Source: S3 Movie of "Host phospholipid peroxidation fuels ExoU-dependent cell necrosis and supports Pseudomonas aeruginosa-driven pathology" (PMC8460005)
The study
The authors study how host cells respond to ExoU, a phospholipase A2-like toxin that the bacterium Pseudomonas aeruginosa injects through its type 3 secretion system. They work with cultured cells, mice and human bronchial organoids, and compare bacteria with and without ExoU, with or without ferrostatin-1, an inhibitor of lipid peroxidation.

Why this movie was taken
It is one of six matching movies (uninfected, exoU-expressing or exoU-deficient bacteria, each with or without ferrostatin-1). Here immortalized mouse bone marrow-derived macrophages lacking Nlrc4 (used to remove the NLRC4 inflammasome response to the bacteria) are infected with exoU-expressing P. aeruginosa at a multiplicity of infection of 1, without ferrostatin-1. Single panel: grey is transmitted light; green is SYTOX green, a dye in the medium used to report plasma membrane permeabilization. The printed label counts time points, 1 to 57; one time point is 150 s, so the movie spans about 140 min. The delay between adding bacteria and the first frame is not stated. No scale bar is visible.

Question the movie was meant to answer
Do SYTOX green signal and cell appearance change over time in these infected macrophages, and if so when, in which cells and how?

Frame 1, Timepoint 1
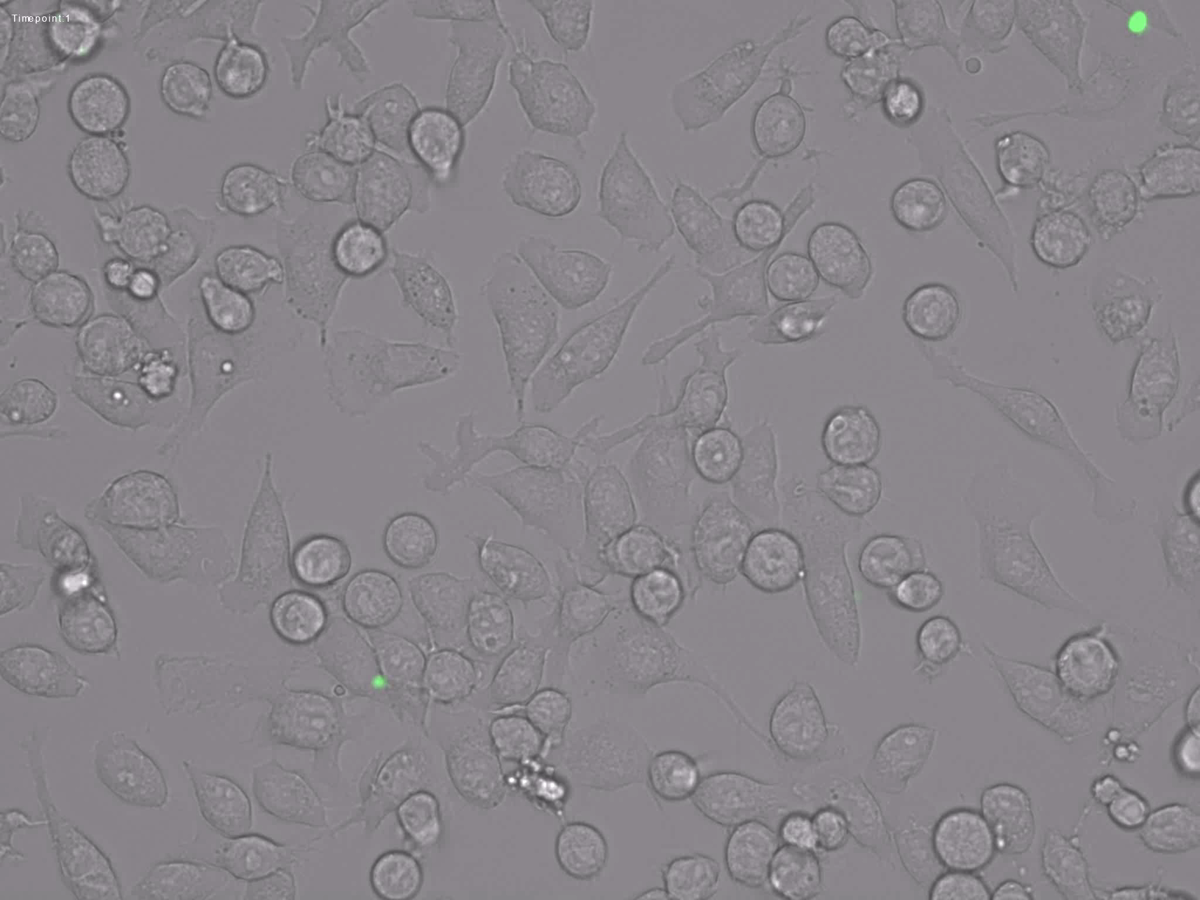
These immortalized macrophages are almost all still sealed, which gives the baseline for watching a bacterial lipase attack their membranes. A healthy macrophage keeps SYTOX green out, and the dye fluoresces strongly only when it enters through a permeabilized plasma membrane and binds nucleic acid. *P. aeruginosa* uses its type 3 secretion needle to inject ExoU, which is known from other work to need host cofactors such as ubiquitin for activity and then to cleave membrane phospholipids. Normally NAIP proteins sense the needle apparatus and flagellin and trigger NLRC4-driven pyroptosis; without Nlrc4 that rapid route is removed, so death caused by ExoU can be followed more cleanly. The ferrostatin-1 companion movies test whether lipid peroxidation contributes.

Here many macrophages are flat or spindle-shaped with thin processes and visible nuclei, while others are round and refractile yet exclude SYTOX, so rounding alone does not mean lysis. Only two obvious SYTOX-positive bodies appear: one approaching nuclear size, and a smaller one among the clustered cells, probably a condensed nucleus or DNA-containing remnant. A few bright, fragmented clumps look like cells that died earlier. Bacteria cannot be identified confidently, so which macrophages have received ExoU is unknown.

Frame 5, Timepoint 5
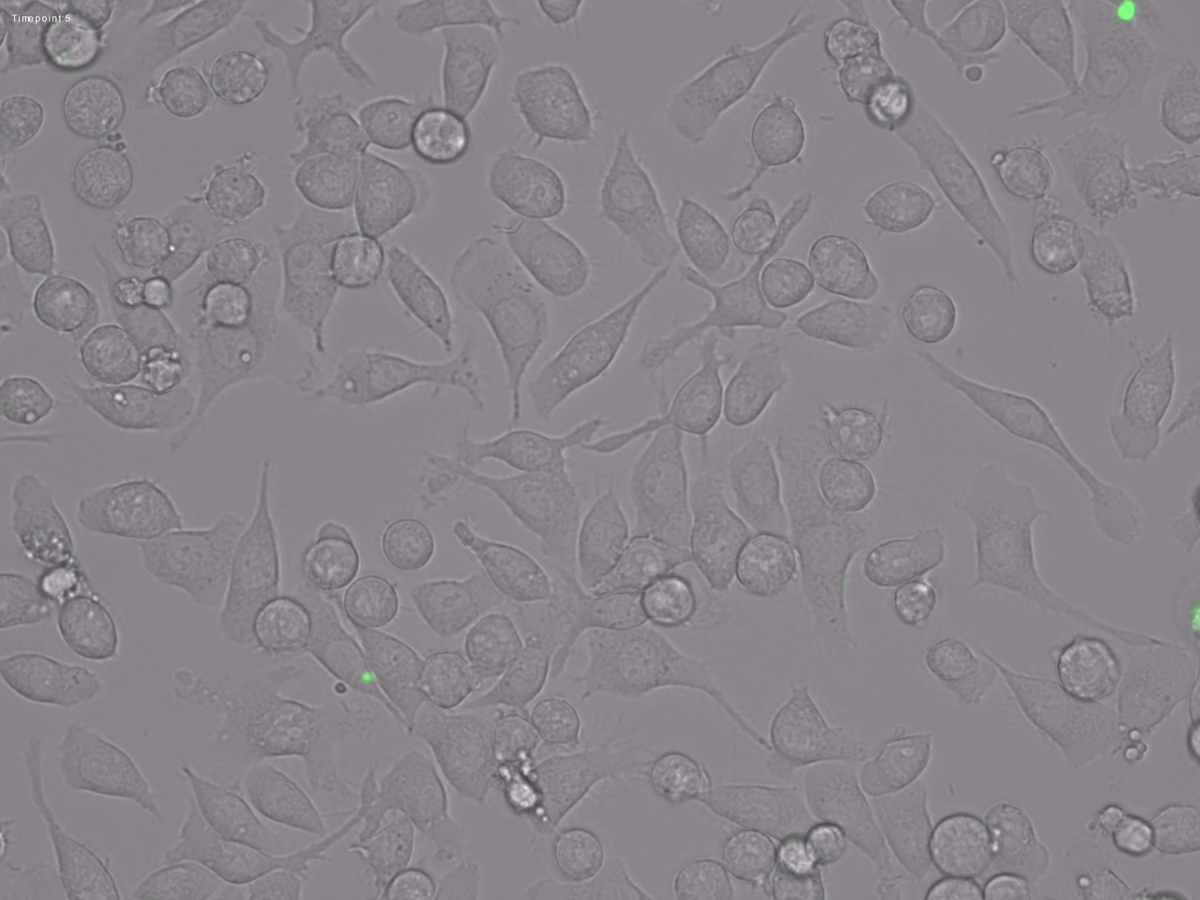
The macrophages are still holding their membranes closed and behaving as live, motile cells over these 10 minutes. In the central cluster, neighbours slide past one another, push out and withdraw ruffles, and reshape from frame to frame. One cell draws into a spindle with a distinct narrow process, and some rounded cells look flatter and less refractile. This active remodelling needs a working actin cytoskeleton and ATP, so any ExoU already injected has not visibly disabled most cells. A small focus change probably adds to the sharper outlines and lower refractility.

The two SYTOX-positive bodies persist without spreading, as expected of remnants that died earlier. A third appears at the right edge midway through, but the field drifts slightly, so it may have moved into view rather than just been permeabilized. No intact macrophage in view clearly turns SYTOX-positive. That fits a lag while bacteria make contact, inject ExoU and membrane damage accumulates, though contact and injection cannot be seen here.

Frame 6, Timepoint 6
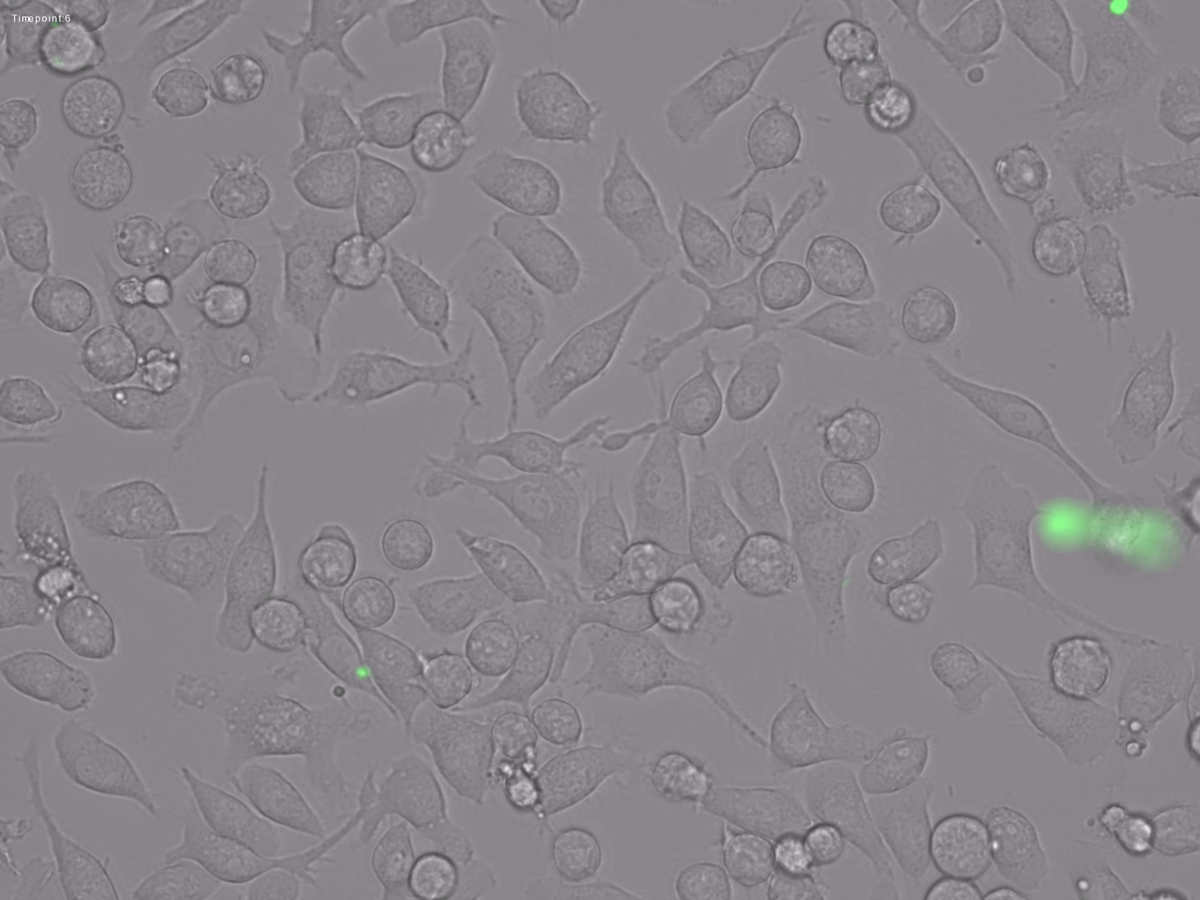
The attached macrophages still keep SYTOX out. The sudden large signal is best explained by already permeabilized cells or remnants drifting in above them, not by fresh lysis. Two adjoining SYTOX-positive bodies, blurred as if above the focal plane, now overlie the far end of the long spindle-shaped macrophage, where no permeabilized cell lay 150 s earlier. The spindle cell's own body and nucleus stay unstained and its outline is intact, and the flat neighbour beside it is likewise unchanged. Macrophages that die can lose adhesion and float, so this material reports earlier death, whether from ExoU or from background loss in culture.

The SYTOX-positive body at the right edge in the previous note has left that spot and may be part of this material, which supports its having moved into view. Elsewhere the stained remnants persist and cells make only small shape changes, so the lag before visible membrane failure continues.

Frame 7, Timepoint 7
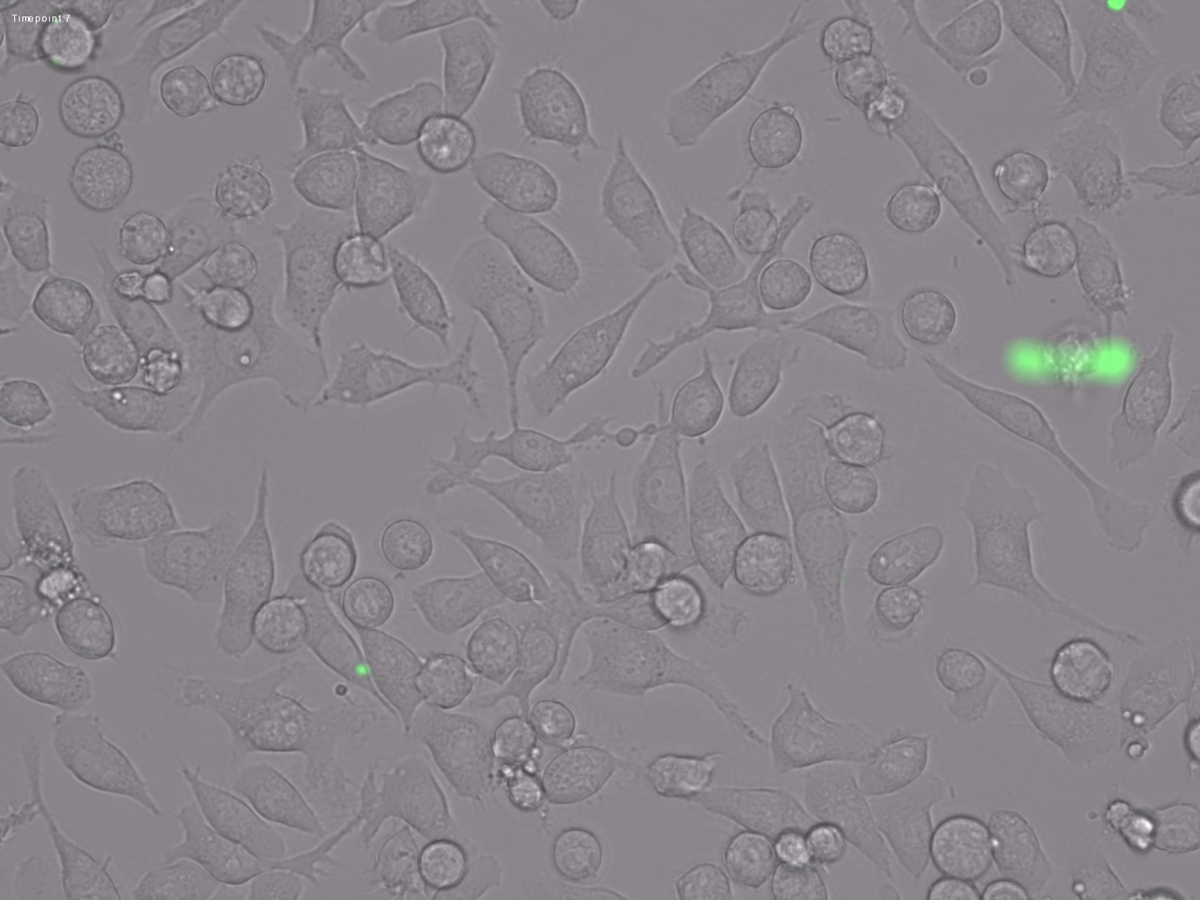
The attached macrophages remain sealed, but a rounded cell resting on the upper end of the long, straight macrophage collapses. In one 150 s step this bright, refractile sphere becomes a small, rough, faintly blebbed body, still without stain, while the two round cells beside it keep their outlines. Its surface has therefore probably broken down, and its barrier may be next.

The large SYTOX-positive material is now shown to be a loose, already permeabilized clump rather than cells lysing in place. In 150 s it has moved about three rounded-cell widths into the gap between other macrophages, too fast for typical macrophage crawling and more consistent with drift in the medium. Its stained bodies now flank a granular clump, probably because it has turned. The uncovered end of the long spindle cell is a broad, smooth, unstained lamella, supporting the earlier reading that it was only overlain.

Macrophages elsewhere still remodel: near the bottom, a rounded cell spreads into a more angular shape, so actin machinery still works there. No clear new permeabilization appears. If ExoU has been injected, its damage has not yet opened these membranes to SYTOX.

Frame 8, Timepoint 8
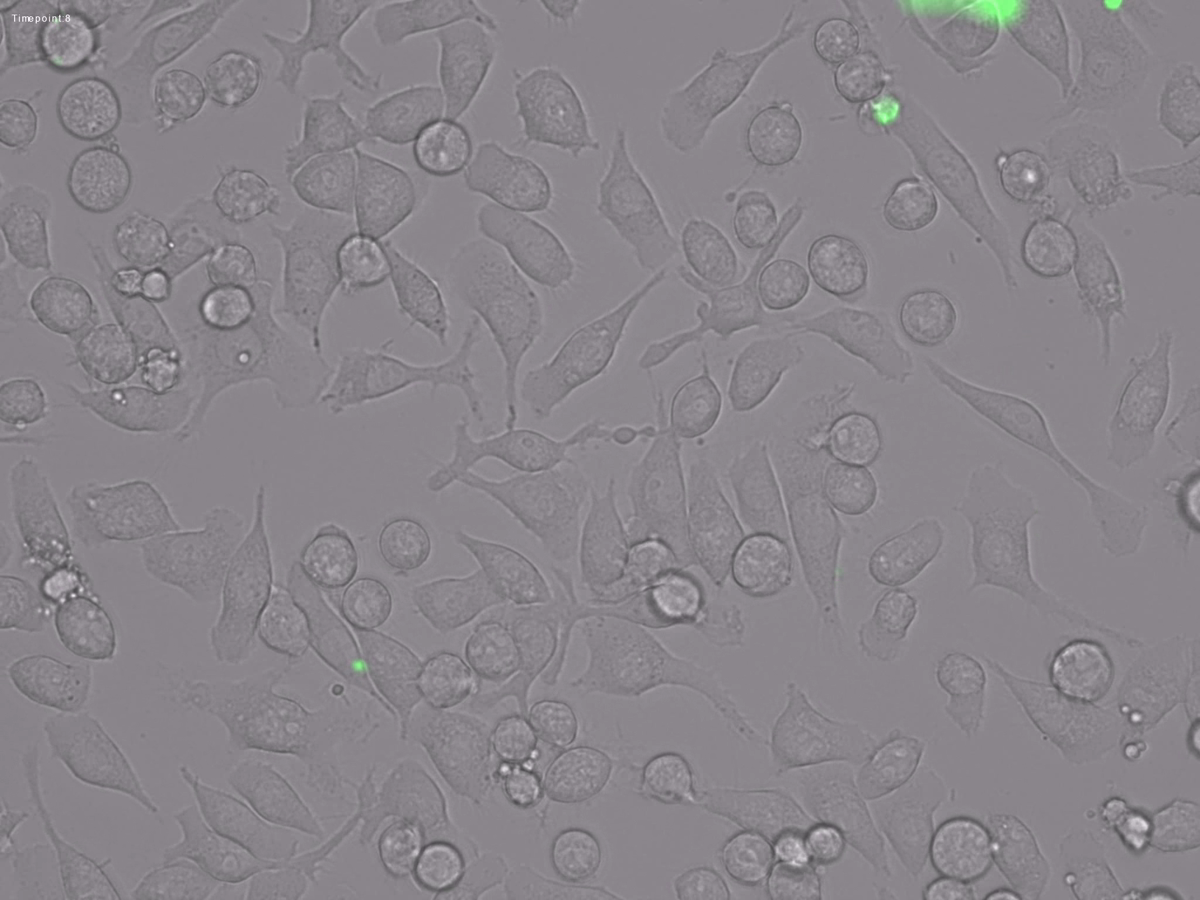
One whole cell has lost its membrane barrier in place, the first such case here, while the attached macrophages around it remain sealed. It is the cell at the upper end of the long, straight macrophage that was a refractile sphere 5 minutes ago and collapsed to a shrunken, rough body one step before the dye appeared. The signal is sharp and fits that body's outline, so dye entry is more likely than drifting stained material settling on it. Collapse of the surface followed within 150 s by dye entry suggests one process of membrane failure. A cell so round and refractile may already have been dying or detaching, so whether ExoU caused this is unclear. The macrophage touching it stays unstained and keeps its shape, so the permeability has not spread to it.

The loose dead-cell clump has left its gap, and a large blurred SYTOX signal at the top edge may be the same material. The macrophages it passed remain unstained and intact, confirming that it was not part of them. Most cells are therefore still in the lag before lysis.

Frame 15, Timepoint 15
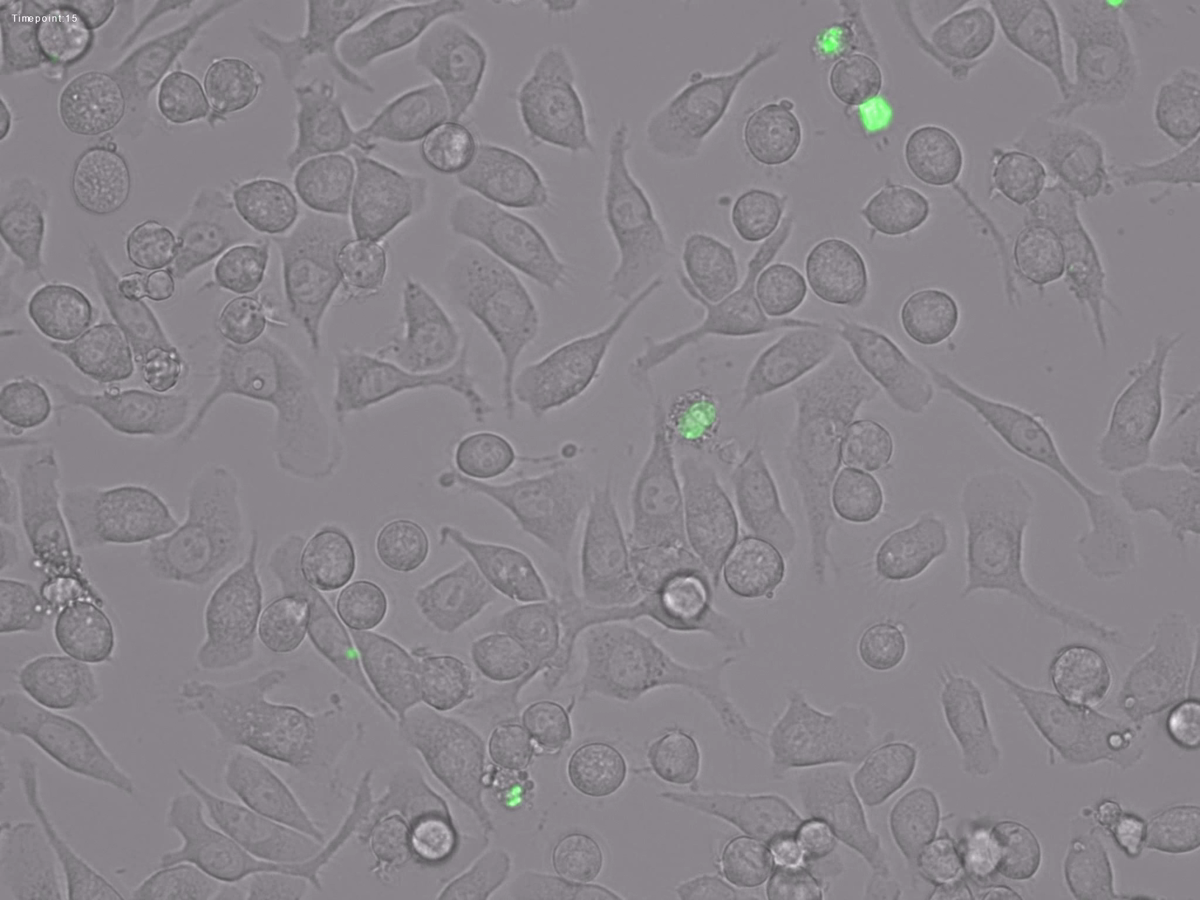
Membrane failure has now reached more whole macrophages, one at a time. The clearest case is the central cell, which draws in its processes and rounds over about 10 minutes while excluding SYTOX. Within one 150 s step, its smooth outline then collapses into a granular, blebbed body with a stained nucleus. This slow retraction and sudden barrier loss would fit lipase damage accumulating to a breaking point, although retraction could also be ordinary motility.

A rounded cell near the top turns rough about one frame before faint SYTOX entry, then brightens, so surface breakdown can precede detectable dye. The first cell to open, just below it, keeps loading until its stain is about as large as the central cell's nucleus. In the lower cluster, an already blebbed body gains several stained lobes, probably a fragmented nucleus that leaked late.

The macrophage between the two stained bodies at the top stays sealed, the long, straight one shortens into an unstained round cell with a tail, and a branched one left of the central corpse rounds within about 5 minutes, also unstained. Retraction therefore does not by itself mean lysis, and permeabilization is patchy, perhaps reflecting uneven injection at low multiplicity.

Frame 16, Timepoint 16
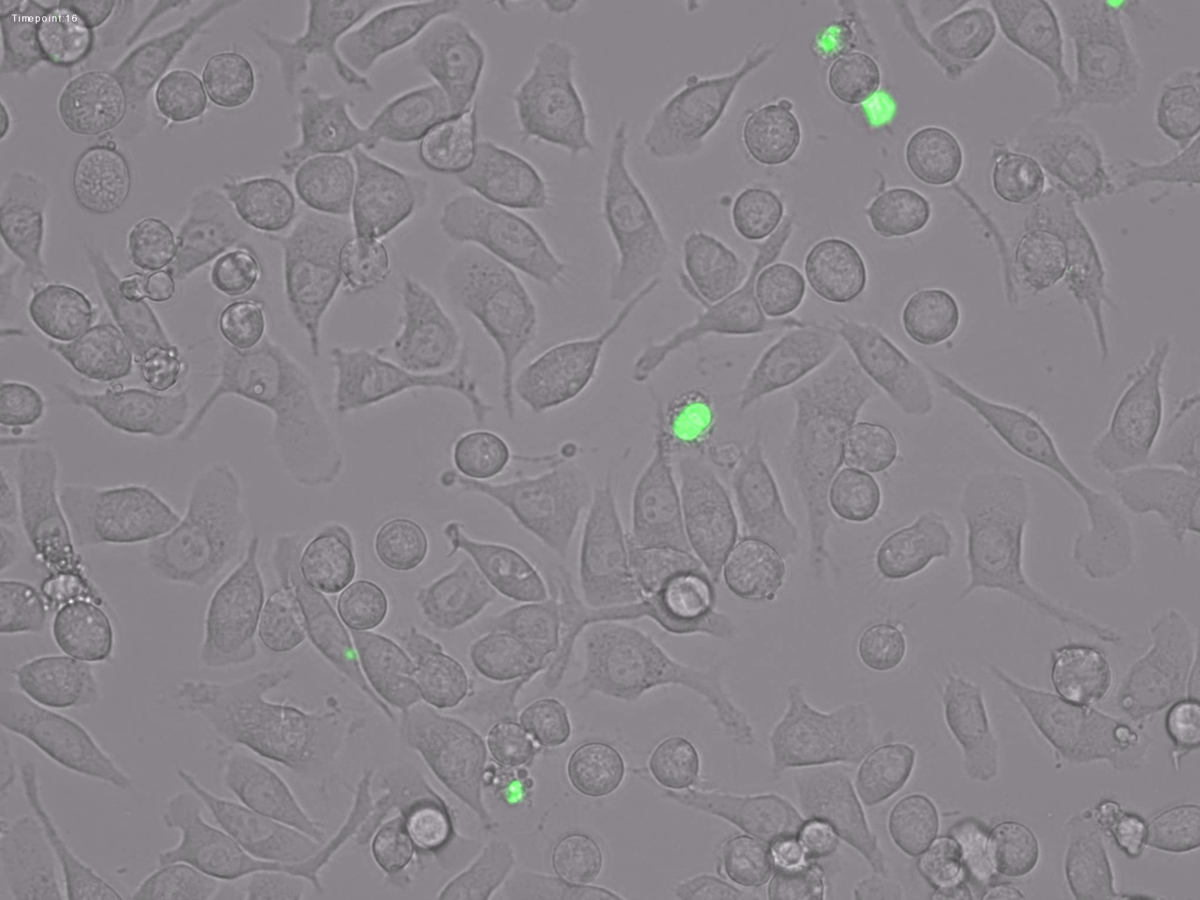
The central macrophage's membrane stays open and SYTOX keeps reaching its DNA. The nucleus was weakly and unevenly stained 150 s ago, and is now intensely and almost uniformly bright. Its two-lobed outline and size change little, so most of the rise probably reflects more dye binding rather than a swelling nucleus. Loading over minutes argues against a brief tear that quickly reseals. It fits barrier loss that persists, as expected if phospholipids are being cleaved faster than repair can replace them, although this movie cannot identify ExoU as the cause. The stain stays in the nucleus, with a granular, blebbed rim of unstained cytoplasm around it, so DNA has not visibly spilled out.

The macrophages touching this corpse remain smooth and unstained. Just above, a branched macrophage keeps its process about as long and only compacts its pale tip, while a spindle neighbour thins its tail and the cell directly below the corpse begins to round, all while excluding dye. That may be ordinary motility or early retraction. No additional whole cell clearly opens in this step.

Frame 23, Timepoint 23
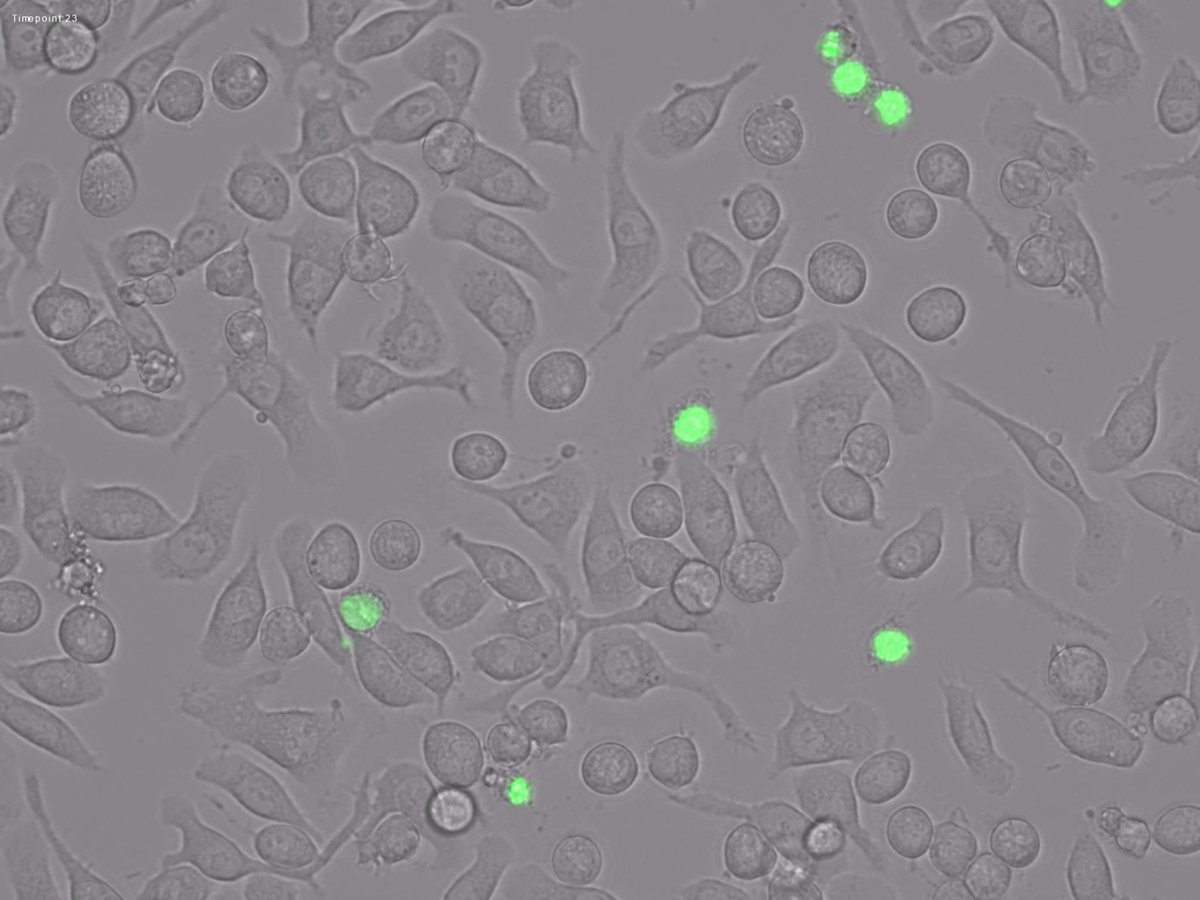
Macrophages are now losing their barrier more often, still one by one: three more whole cells admit SYTOX in about 17 minutes. The isolated round cell is clearest. Its smooth edge becomes pale and granular while it still excludes dye, then its nucleus stains unevenly and becomes intensely bright within about 5 minutes. This supports surface breakdown preceding detectable dye entry. It touches no other cell, so contact with a corpse is not required. The previously sealed macrophage between the two stained bodies near the top opens later, and a round cell in the left-hand cluster is only starting to load its nucleus now.

Two other spindle-shaped macrophages, one next to the central corpse, retract into smooth, unstained balls, one keeping a thin tail. They may be approaching failure, but many round cells remain sealed. The central corpse's two-lobed nucleus has become rounder and its stain persists, suggesting late nuclear relaxation or swelling. Staggered failure could reflect unequal ExoU injection or membrane repair capacity, neither visible here.

